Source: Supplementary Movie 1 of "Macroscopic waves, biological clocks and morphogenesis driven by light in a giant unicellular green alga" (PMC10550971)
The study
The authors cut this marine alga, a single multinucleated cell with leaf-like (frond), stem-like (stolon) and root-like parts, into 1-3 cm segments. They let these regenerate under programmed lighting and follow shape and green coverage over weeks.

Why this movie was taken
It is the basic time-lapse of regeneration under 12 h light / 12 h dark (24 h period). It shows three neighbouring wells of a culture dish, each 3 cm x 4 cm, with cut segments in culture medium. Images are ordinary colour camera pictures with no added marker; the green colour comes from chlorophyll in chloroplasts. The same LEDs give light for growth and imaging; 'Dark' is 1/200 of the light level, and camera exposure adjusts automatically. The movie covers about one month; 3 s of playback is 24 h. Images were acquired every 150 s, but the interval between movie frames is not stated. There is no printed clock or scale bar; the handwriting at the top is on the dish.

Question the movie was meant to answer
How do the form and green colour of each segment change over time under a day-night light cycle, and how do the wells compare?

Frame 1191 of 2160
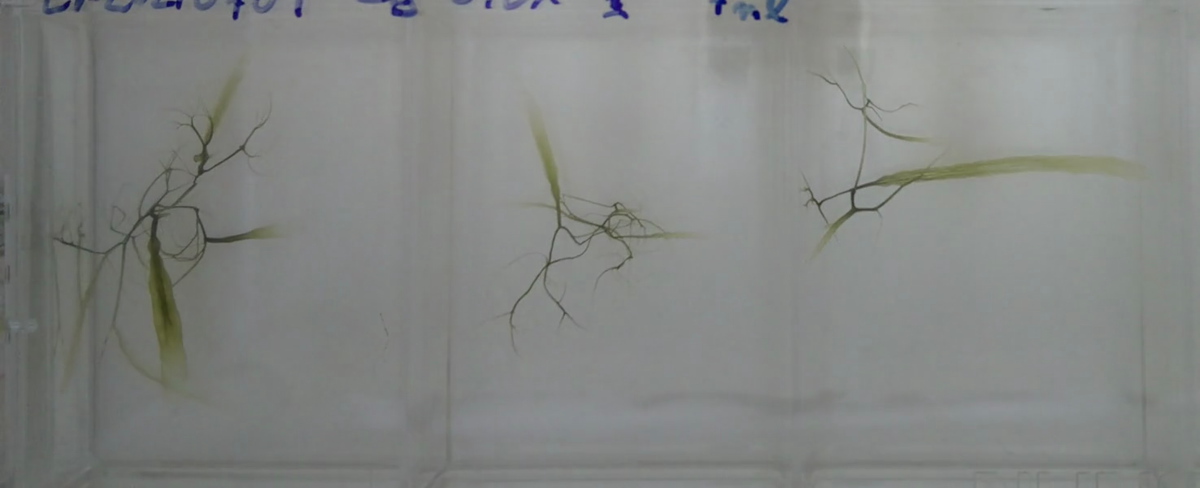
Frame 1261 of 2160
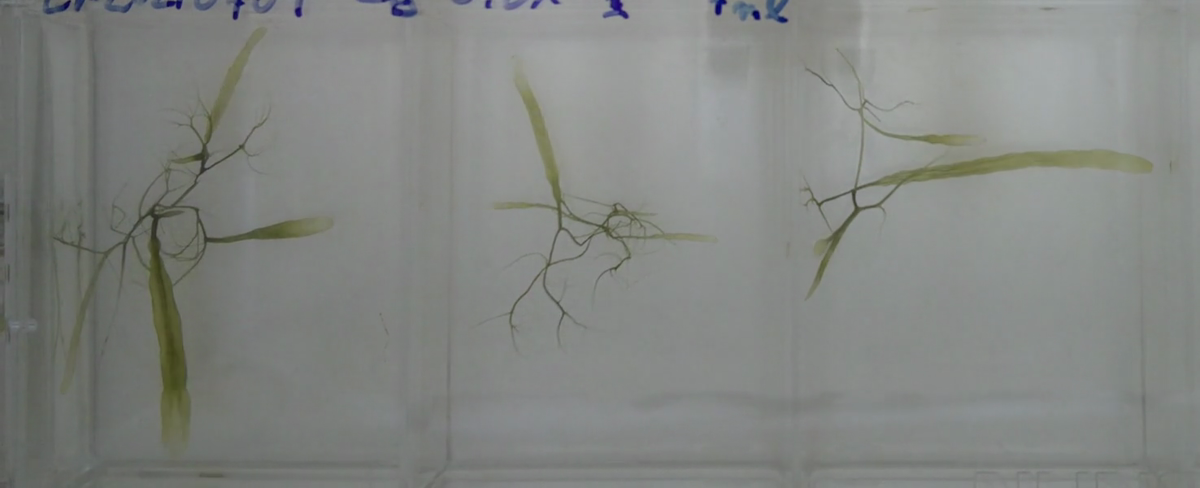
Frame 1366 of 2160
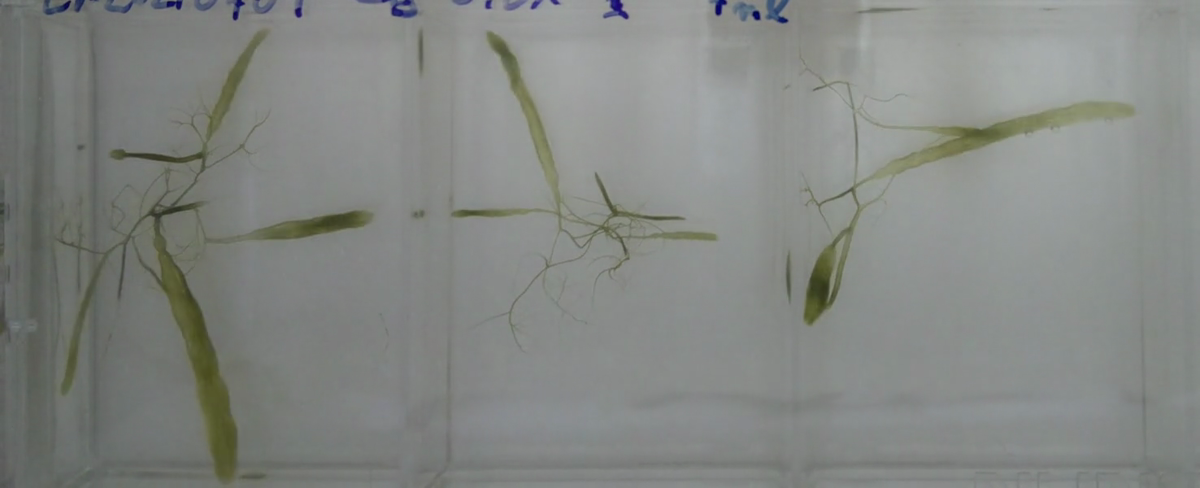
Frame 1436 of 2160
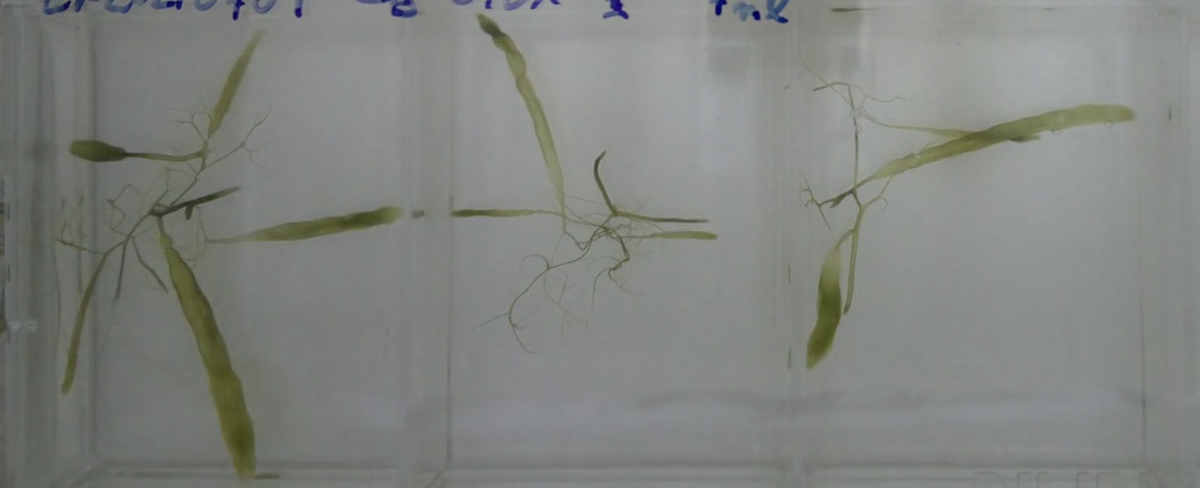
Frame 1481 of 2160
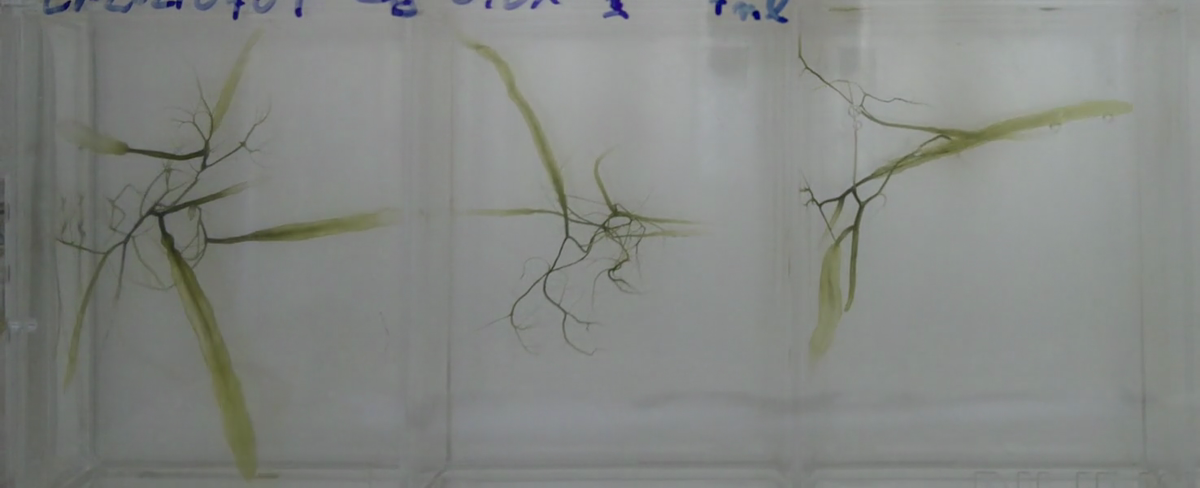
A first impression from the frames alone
An axis appears to die back after its frond is abandoned, then regrows and bears paired fronds. The oldest frond fades to a ghost by about 1232 and is gone by 1294. The axis leading to it thins to a pale thread below a dark upper stub (1294, 1355, 1366). A dark, tapering process then occupies that line and lengthens (1436, 1540, 1656), and by 1901 it is a stalk bearing two opposite blades. This looks like abandonment followed by reuse of the surviving stump, which the notes treat as unrelated events. Continuity of stub and new stalk is inferred, because neighbouring processes overlap here.

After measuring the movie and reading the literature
Seaweed abandons a leaf, then regrows from stump
In one of three filmed single-celled seaweeds, the oldest leaf and the outer half of the stem leading to it lost their green over about two days, leaving a sharply ended green stump from whose end, about two days later, a new runner grew and went on to bear a pair of leaves.

Three things could not be tested: whether the boundary is a plug or wall, whether hidden injury started the loss, and whether an experiment would repeat it. What follows is what the pixels show.

Each evening the green of this giant cell draws back from its fronds, and each morning it returns. In the left cell one old frond stopped being refilled. Its daily peak held at 27-31 units for nine cycles, then fell to 13 and 4 on successive days, with paler nights from the cycle starting at frame 1081. The ghost frond stayed in place while neighbours kept their colour.

The axis failed in almost the same cycles, so which came first is not resolved. The outer half fell to background while the inner half later darkened. Green retreated almost to the node during frames 1241-1277, then returned only to y 301-302, and that end stayed fixed through two light phases.

About two days later a process grew from that end, angled beside the empty thread. On its first two nights its colour withdrew towards the junction and came back; on the third, colour near the junction hardly fell. Stump and outgrowth are therefore one compartment for chloroplasts. It lengthened, budded opposite blades at about frame 1737 some 100 px beyond the junction, and continued as a runner. The first reader's inference of continuity is correct, except that the blades sit on a new runner and not on the stump.

How common is it? Loss with a green remnant occurred in 3 of about 13 established fronds, in 2 of 3 cells. Only 1 of 3 remnants resprouted; the others were followed for 3-4 days. One remnant was ragged. Well green fell during two of the losses, so recovery of the contents is not shown. Two of three lost fronds were crossed by newer parts, but the uncovered part of the first faded as well, and other crossed fronds stayed green. Passive local death that healed at its living edge remains the strongest rival, since whole wells in this study also decline.

The source paper prints this cell before and after (Fig. 1b) without comment in the text or supplements read. Among opened papers the nearest are the source and Halimeda segment filling. What is left as new is one resolved sequence: permanent failure of the daily return, a fixed end, and a runner from that end. I call it a new case of a known kind.

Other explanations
(1) Stalk from another node merely crossing the line. AGAINST: starts at the stub end and exchanges colour with it. 3%.
(2) Old tube refilled after a deep retreat. AGAINST: the old frond stayed at 2-4 in four cycles 1297-1513, against 27-31 before; the new process runs beside the visible empty thread. 4%.
(3) Passive local death, hidden injury or break, healed at the living edge. FOR: looks like a healed cut; other samples in this paper lose green as whole wells (2 of 3 under 12L-12D, Supplementary Fig. 1), so death in culture is common. AGAINST: ghost and thread stayed in place, nights paled one to two cycles earlier, and the retained part darkened. 30% as trigger.
(4) Gamete formation. No mottling or release seen at this resolution. 5%.
(5) Shading or contact by a newer part. FOR: 2 of 3 lost fronds were crossed (frond 1 from about 1160; frond 3 along its length from 1457 or earlier). AGAINST: the part of frond 1 measured at x 112-150 was not covered (newer frond begins at x 156 or more), yet its green fraction fell 0.88 to 0.10 by 1233; frond 2 was not crossed up to 1817; at least two crossed fronds in the left cell (the large central one, crossed 2033-2105, and the right broad one, overlaid 1745-2105) stayed green. 10% as contributor.
(6) Exposure or bleaching artefact: neighbouring fronds keep their colour. <1%.
(7) Fixed lifespan: losses at about 16, 12 and 20 days, while older fronds of the left cell persist. Unlikely.

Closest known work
Nearest opened: PMC10550971 (source), daily green waves in these cells. Left as new: in one frond of one cell, the wave failing for good, a fixed mid-axis end, and regrowth from it.
PMC3130027 (opened), Halimeda: chloroplasts withdraw at night, return before dawn, and mass movement fills new segments. Same: chloroplast traffic builds organs in a coenocyte; differs: no permanent emptying or stump regrowth in the passages read.
PMC4287348 (opened), Caulerpa taxifolia: nightly retreat to frond base and stolon; cites a wounding response and regeneration.
PMC4408836 (opened): any fragment regenerates the whole.
PMC6226502 (opened): spread by fragments. PMC2621152 (opened): no passage found on frond death.
From memory, not opened: blade abandonment/proliferation in Avrainvillea (Littler and Littler 1999); searches did not find it. Wound plugs and regrowth at cut ends in Caulerpa are established knowledge.

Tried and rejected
Stalk from another node: rejected. Exposure or bleaching: rejected. Axis simply pale at night: rejected, since in cycles 505-1009 the part later lost was darker at night than by day. Direct shading of frond 1: the uncovered part faded too. Fixed lifespan: not supported. Frond first, axis second: not resolved.

Corrections to my first version: 'each night the new process empties to the junction' was too strong (two nights only); 'five light phases never refill' was wrong (partial refill at 1225, then four cycles near zero); 'eight cycles' is nine.

Measurements against the reading: left-well green fell 18,512 to 15,846 px as frond 1 was lost (1169 to 1241) before rising; right-well green fell 19,286 (1817) to 16,890 (2105); left-well green also slipped from 58,642 (1961) to 55,848 (2105). So a local transfer of green to the rest of the cell is not demonstrated. The tip finder is unreliable before 1241. Blades are lateral on the runner, not on the stump.

